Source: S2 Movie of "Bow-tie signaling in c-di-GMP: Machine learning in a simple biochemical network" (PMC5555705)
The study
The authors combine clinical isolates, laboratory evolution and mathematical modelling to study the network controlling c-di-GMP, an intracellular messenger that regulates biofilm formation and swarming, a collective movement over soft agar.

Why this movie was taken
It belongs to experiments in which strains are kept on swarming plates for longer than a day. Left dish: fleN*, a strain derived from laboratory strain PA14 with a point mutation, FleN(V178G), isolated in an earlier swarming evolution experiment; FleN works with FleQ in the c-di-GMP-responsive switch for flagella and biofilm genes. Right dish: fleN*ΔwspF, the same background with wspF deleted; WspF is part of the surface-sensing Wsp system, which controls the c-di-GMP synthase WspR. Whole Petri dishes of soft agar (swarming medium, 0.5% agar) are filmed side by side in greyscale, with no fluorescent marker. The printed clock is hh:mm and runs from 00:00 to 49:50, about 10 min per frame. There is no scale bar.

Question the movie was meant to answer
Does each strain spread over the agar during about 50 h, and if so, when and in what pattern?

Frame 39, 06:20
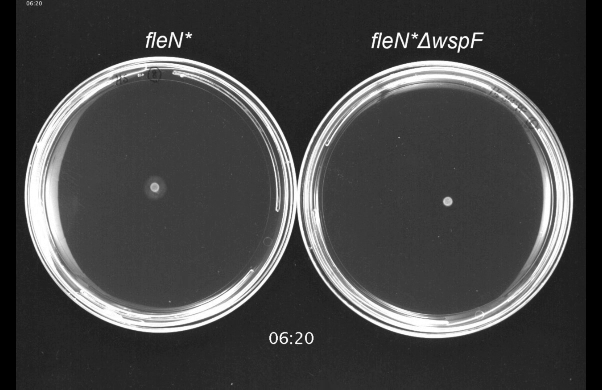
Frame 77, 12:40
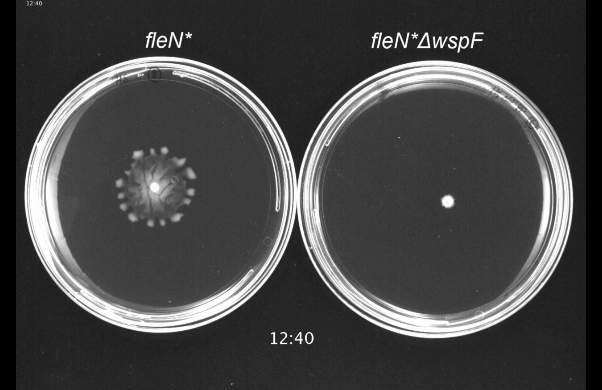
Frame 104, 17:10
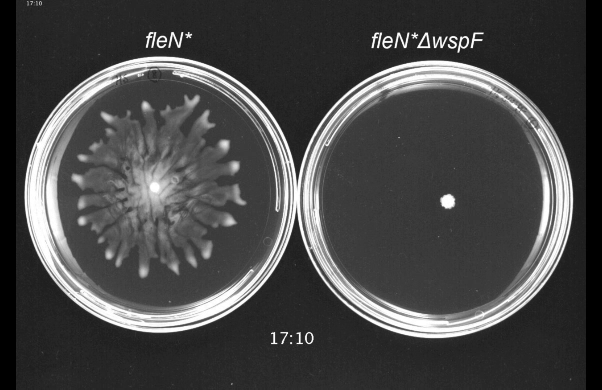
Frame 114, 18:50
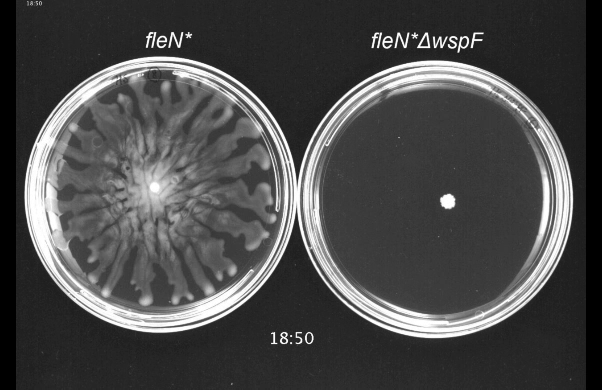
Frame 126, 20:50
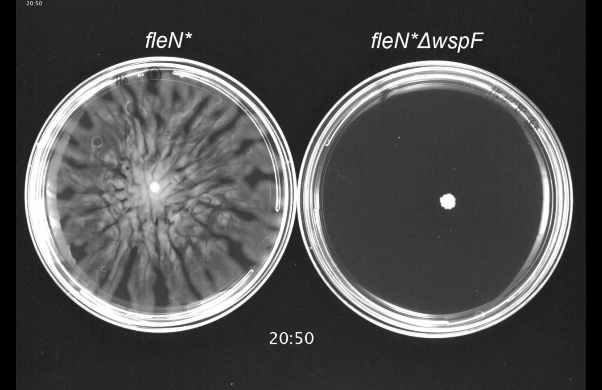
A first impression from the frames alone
The swarm front alternates between narrow tips and broad fronts, roughly in step around the rim. Seen: the rim is spiky at 09:50, nearly filled at 11:20, broken into separate dense tips at 12:40, broad at 14:10, finely toothed at 15:30, made of dense-tipped tendrils at 17:00, and flared or hammerheaded in many places by 18:20. Most of the rim shows a similar form at each time, although widely separated tendrils should be locally independent. The repeat is roughly 2.5–3 h over two to three cycles. Inference: a build-up and release cycle (cells crowd at the tip, surfactant or flow lets them spread, density falls, tips form again) could synchronise because all parts started together. A colony-wide signal or an environmental rhythm such as humidity cycling is also possible. Rhythmic advance is well known in Proteus; the background does not describe it here.

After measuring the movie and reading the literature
Dense swarm rim breaks into fast-moving blobs
In two of two dishes of a fast-swarming bacterial strain, the spreading edge gathers into a dense rim that breaks into separate fast-moving blobs; in one dish this happens almost all round within about half an hour to an hour, but the edge does not go on to pulse at a steady beat.

A hyperswarming strain of Pseudomonas aeruginosa spreads over soft agar. The first reader saw its front alternate between narrow tips and broad lobes, in step round the rim, about every 2.5-3 h.

The steady beat is not supported. In the main dish the narrow phases come at 10.3, 12.2 and 16.7 h, intervals of 1.9 and 4.5 h, with no autocorrelation peak, while the same test finds a planted 2.75 h rhythm. Two cycles are too few to settle it, and the deciding test, staggered inoculation in one chamber, cannot be run on these files.

The alternation itself is real, and one change is striking. At about 10 h the edge has small teeth. Tips then slow while the gaps keep moving, so notches close in 10 of 12 sectors and the rim brightens. Near 11.5 h it necks into bright blobs, and tips go from about 2 to nearly 12 px/h in 80 min. Sector agreement is 0.73 against a chance level of 0.18. With 12 sectors, 10-11 surge within about a quarter hour of the median; with 24, only 14-15 do. Afterwards agreement is weak, though above chance in 3 of 4 measures. Lighting is steady.

In the other movie's fleN* dish a dense rim also breaks into blobs, so break-up is seen in 2 of 2 dishes. But there it starts on one side and takes 1.5-2 h, only 2-6 of 12 sectors surge together, and notches close in 6 of 12. Near-simultaneous break-up is therefore 1 of 2. I corrected a centring error in my earlier measurements of that dish.

The likeliest reading is crowding and release: an edge held by surface tension until density and surfactant let it yield. That is inferred; neither was measured. The nearest paper I opened describes this sequence for Bacillus subtilis tendrils (PMC4616241). What remains is this form in one P. aeruginosa mutant. Two results count against simple versions: aligning by radius lowers agreement, and the non-swarming colony next door gains signal faster at 10-12 h, so a chamber event cannot be excluded.

The source paper's passages and figures I opened (Figs 4 and 6, S6, S7, S1 Text) use swarms as end points or start times and do not discuss rim form. My literature search covered open papers only, and one key study of P. aeruginosa swarm phases was not found.

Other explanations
One-off colony-wide switch (quorum sensing or surfactant): for, sector agreement 0.73 and surge in 10-11 of 12 sectors; against, staggered break-up in S1 (2-6 of 12). Can merge with the lead. About 20%.
Plate or chamber event (humidity, temperature): for, during 10-12 h the non-swarming colony on the main movie's other dish gains signal faster (1.8-2.0 per 40 min against 1.1-1.2 before and 1.1-1.6 after), near the fleN* event. Against, S1's non-swarmer shows a smaller rise (1.2-1.5) at 10.7-12 h, after its fleN* rim had begun to break, and growth or camera response could give either. No humidity record; cannot be excluded. About 15%.
Repeating internal oscillator of 2.5-3 h: for, S1 mean troughs at 11.8 and 14.2 h and weak late agreement; against, unequal main intervals and no autocorrelation peak. About 7%.
Imaging artefact: against, visible shape change and steady background. About 3%.

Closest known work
NEAREST, PMC4616241 (opened; Bacillus subtilis): surface tension restrains the colony, density and surfactin rise, and a local breach sends out a tendril. Same order of crowding then breach; differs in species, and the passages read do not report near-simultaneous break-up of a whole rim. What is left as new: this form in a P. aeruginosa FleN mutant, 2 dishes, near-simultaneous in 1.
PMC10540860 (opened; review): four phases of P. aeruginosa swarm expansion (Madukoma et al. 2019, itself not found) and Marangoni models of tendrils. Differs: tendril phase has slower expansion, here tips speed up.
PMC10327653 (opened): tips and surfactant boundary advance together; no cycle in passages read.
PMC8073002 (opened): branch width and density against nutrient and agar.
PMC6491038 (opened): thin-film theory of steady swarm fronts.
PMC5827038 (opened; non-living drop): rim breaks to a ring of droplets and repeats; looks alike, different physics and timescale.

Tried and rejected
Strict 2.5-3 h period, lighting change, threshold choice and local radius alone as the timer rejected. A check used a wrong centre and is void. S1 left-dish numbers in checks used a centre about 11 px off; checks replace them, and the correction raised S1 late agreement. My earlier draft said 11 of 12 sectors without the 24-sector result, and that closure was absent in S1; a check shows 14-15 of 24 and partial closure in 6 of 12 S1 sectors. Phase-randomised nulls treat sectors as independent and ignore shared growth trends, so they may overstate agreement.

